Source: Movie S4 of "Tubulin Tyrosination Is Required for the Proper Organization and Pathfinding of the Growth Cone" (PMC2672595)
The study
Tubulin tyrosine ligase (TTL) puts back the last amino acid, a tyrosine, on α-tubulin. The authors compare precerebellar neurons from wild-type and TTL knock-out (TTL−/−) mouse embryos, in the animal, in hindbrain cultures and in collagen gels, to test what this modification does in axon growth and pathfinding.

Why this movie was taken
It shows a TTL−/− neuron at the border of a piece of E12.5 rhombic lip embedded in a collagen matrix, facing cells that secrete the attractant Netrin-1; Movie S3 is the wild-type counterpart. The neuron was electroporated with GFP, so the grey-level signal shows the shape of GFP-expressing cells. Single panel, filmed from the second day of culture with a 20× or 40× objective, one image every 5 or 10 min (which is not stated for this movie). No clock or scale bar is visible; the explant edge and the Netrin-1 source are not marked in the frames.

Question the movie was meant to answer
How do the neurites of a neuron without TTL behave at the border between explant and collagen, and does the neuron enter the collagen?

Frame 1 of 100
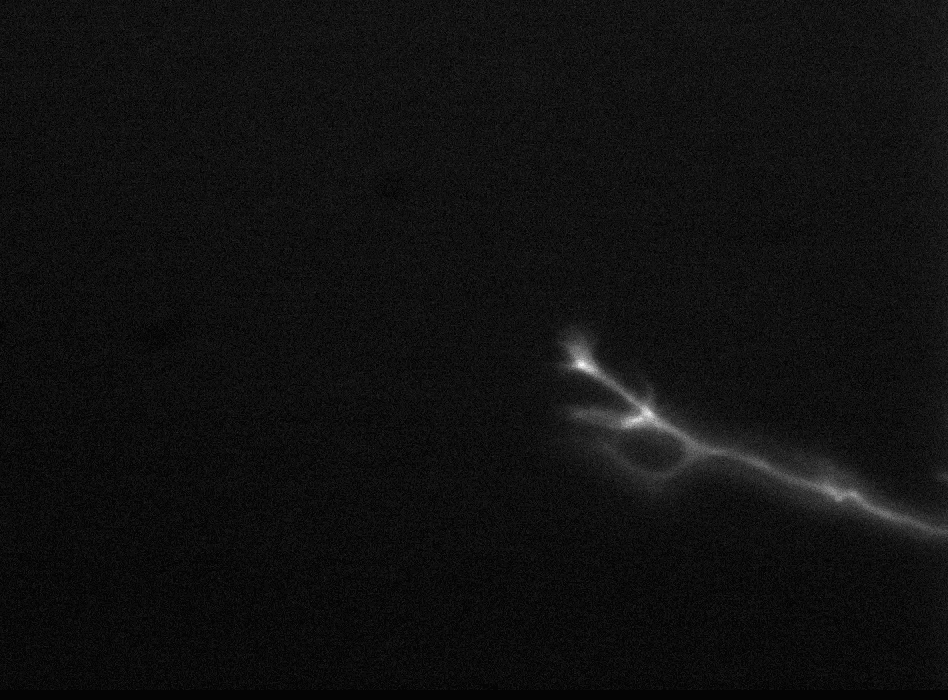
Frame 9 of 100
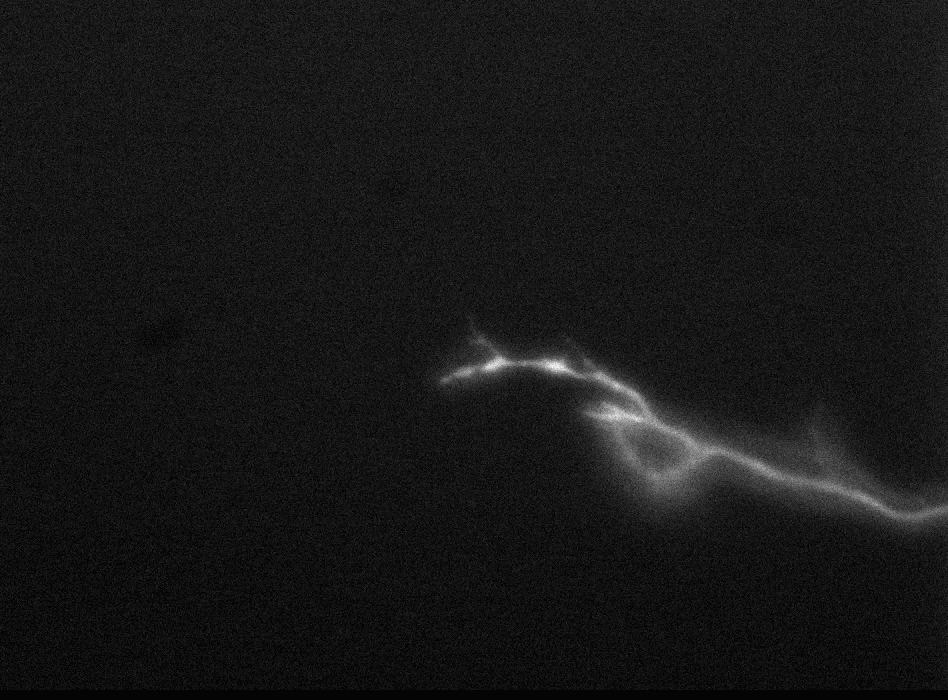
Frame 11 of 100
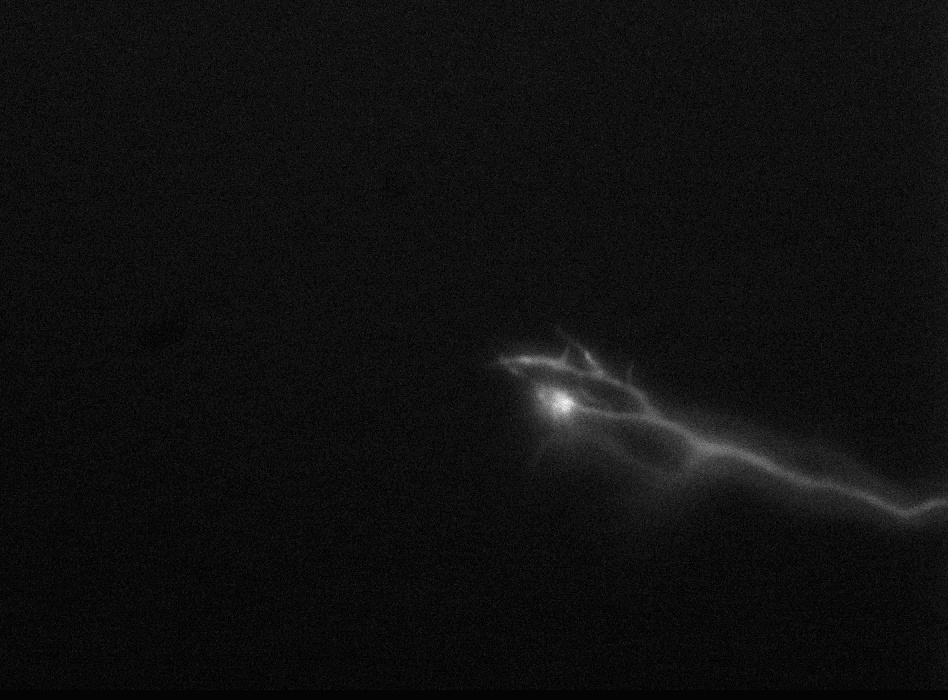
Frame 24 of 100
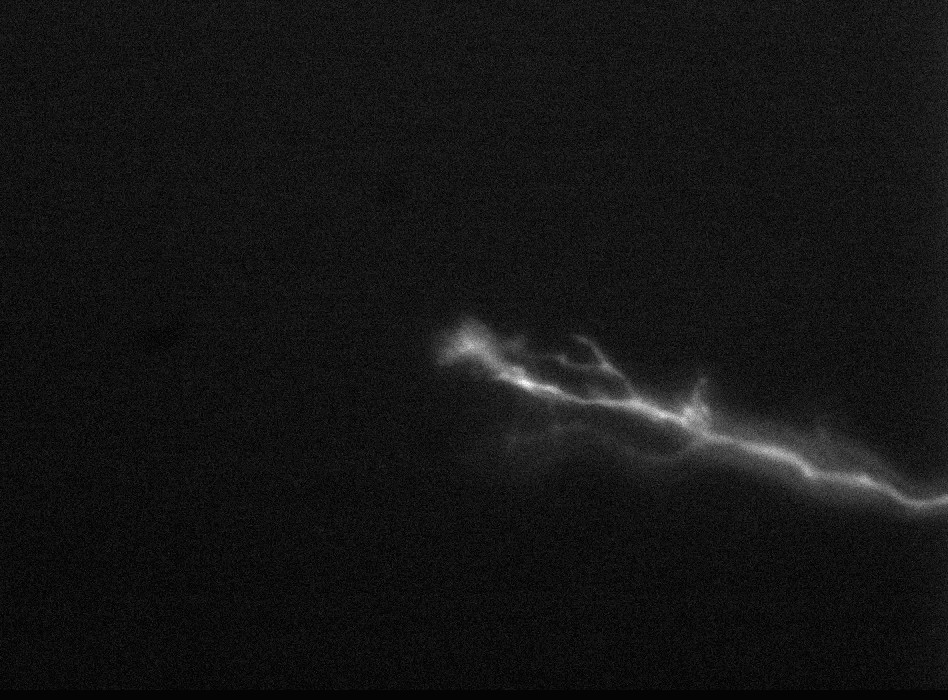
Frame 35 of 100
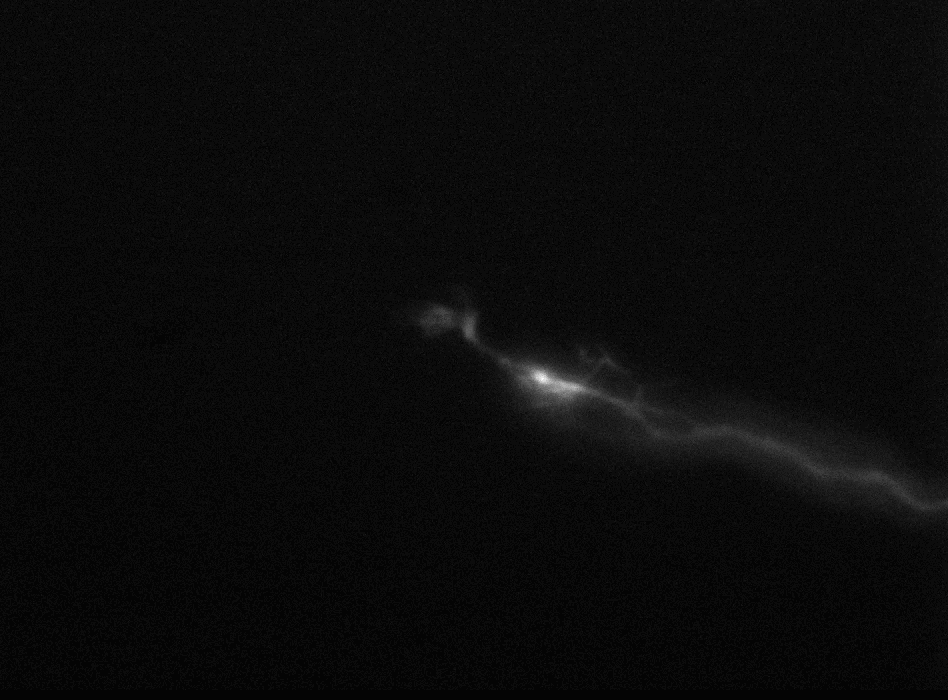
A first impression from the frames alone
The final lead axon follows the route of the earliest rejected side process. The curved process dips, rises to a crest and carries a fuzzy tip around frame 17. It fades at about frames 26-34, reappears at frames 38-40 and becomes hard to separate from the shaft at 43-51. From about frame 63 the bypassing strand has nearly the same trough and crest, and by 77-100 it is the main shaft. The crest sits at almost the same place in frames 17, 40 and 80-100. The notes treat the bypass as a new front. The neuron may instead have kept a very thin or defocused trace of its first alternative and reinforced it tens of frames later, so a branch that seems pruned may only have drained. An unlabelled cell, a matrix groove or a second GFP-positive axon on the same track would also give route fidelity.

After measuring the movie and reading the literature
A faded side strand may become main axon
In one mouse axon lacking TTL, a short stretch of a faded side strand lay almost where the later main axon formed, but the movie cannot prove that the strand survived while it was too faint to see.

What could not be shown comes first. The claim that a rejected branch survived and was refilled needs proof of continuity, and this single-plane GFP movie cannot give it. The available test, faint signal on the expected path, passed in 3 of 7 dim windows. The count is one strand in one axon.

The axon tip makes a small loop below its main shaft, leaving at a fork and rising to a crest. The route match is real for this segment: the centreline at frames 38-42 lies within 4.8 px rms of the final shaft at 77-90, and frames 61-66 within 2.8 px. Frames 15-22 are about 17 px lower, but the preparation drifts; correction by a dim blob leaves about 6 px, although it slightly worsens the 38-42 match. Of two upper strands, one was equally stable and one moved 13.5 px.

The first reader's title is wrong in two ways. The earliest process shrinks to a stub by frame 7 and regrows at 8-14, so the earliest one is not kept. Beyond the crest the new front runs about 26 px below the frame 40-42 branch, so the full route is not reused.

Persistence is plausible but weak. Signal exceeds all linear controls at 26-28, 32-34 and 53-55, and in the pool 47-55. It does not at 29-31 or 35-37, and 47-49 and 50-52 are not significant alone. The path was drawn by hand, and the end near the fork cannot be separated at 43-60. Protrusions sweeping down at 56-59 could have rebuilt the strand, and the frame 1-14 episode shows that rebuilding can follow nearly the same line. Defocus adds to the fading.

I favour partial thinning and refilling of an attached strand, about 55%, over rebuilding, about 33%. A bridge from crest to upper shaft may hold the crest in place; that is inference. Wild-type movies show no such loop and the other TTL-/- movie nothing comparable in sampled frames, so any role of TTL is untested.

Figures suggest that the supplied label is interchanged: this movie resembles Fig. 5D, an axon tip in collagen, and s006 matches Fig. 6B. Fig. 5D' draws loops and the new lead; the text read describes branching and elimination, not reuse. Branch switching, widening of thin neurites and tension-set loops are known. What remains is a modest single case.

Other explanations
(1) Partial loss, then rebuilding by new protrusions from the bright node: about 33%. For: at frames 56-59 a fan and thin strands sweep down into this space just before the strand brightens; the strand was lost at frame 7 and rebuilt on nearly the same line (frames 1-4 versus 15-22: 2.7 px rms after drift correction), so route match does not require persistence. Against: pooled 47-55 signal on the path, arc back by 59-61.
(2) Matrix groove, unlabelled cell or axon as guide: about 10%. For: the same rebuilding on one line. Against: beyond the crest the route differs by about 26 px. Untested without transmitted light.
(3) A second GFP axon: about 2%. The strand leaves this shaft at one fork; a bundle of labelled axons is not excluded.
(4) Focus: contributes to fading (broad halo while the upper branches are sharp) and perhaps to the frame 38 return; does not explain frame 7 or the new outgrowth.
(5) Fixed pattern, repeated frames, bleaching: rejected. Specks stay while the neuron moves, no frame repeats, signal rises again.

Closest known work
Nearest: PMC2672595 (opened): the same axon type, branching and elimination reported, new lead drawn in Fig. 5D'. Left as new: only that one segment of the lead lies on the line of a faded strand, in one axon.
PMC3911915 (opened, passages): growth of one branch with retraction of its sibling, model and cited experiments; no return along a faded strand.
PMC4805541 (opened, passages): actin waves widen thin neurites and give bursts of growth in cultured hippocampal neurons; similar reuse of an existing process, but with cytoskeletal markers and whole neurites.
PMC5478281 (opened, passages): tension and adhesion set junctions and loops between axon shafts; may explain a held crest and moving fork; no refilling.
PMC7642122 (search abstract only): leading-process branching in interneurons.
Searches in checks gave no report of this exact sequence; the search was limited.

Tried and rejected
A first Viterbi ridge score had a contaminated null (99th percentile 0.073, above many frames with a plainly visible strand); its detection values were dropped and only centrelines of visible groups kept. Drift from the dark specks was rejected because they do not move with the sample. Outer-route picks at 16-22 and 38-39 jumped between noise peaks; 40-42 was used only at x=480-500. Per-frame peaks in the dim gaps were not treated as tracks. My earlier statement that other strands are equally stable was narrowed: one of two upper strands moved 13.5 px.

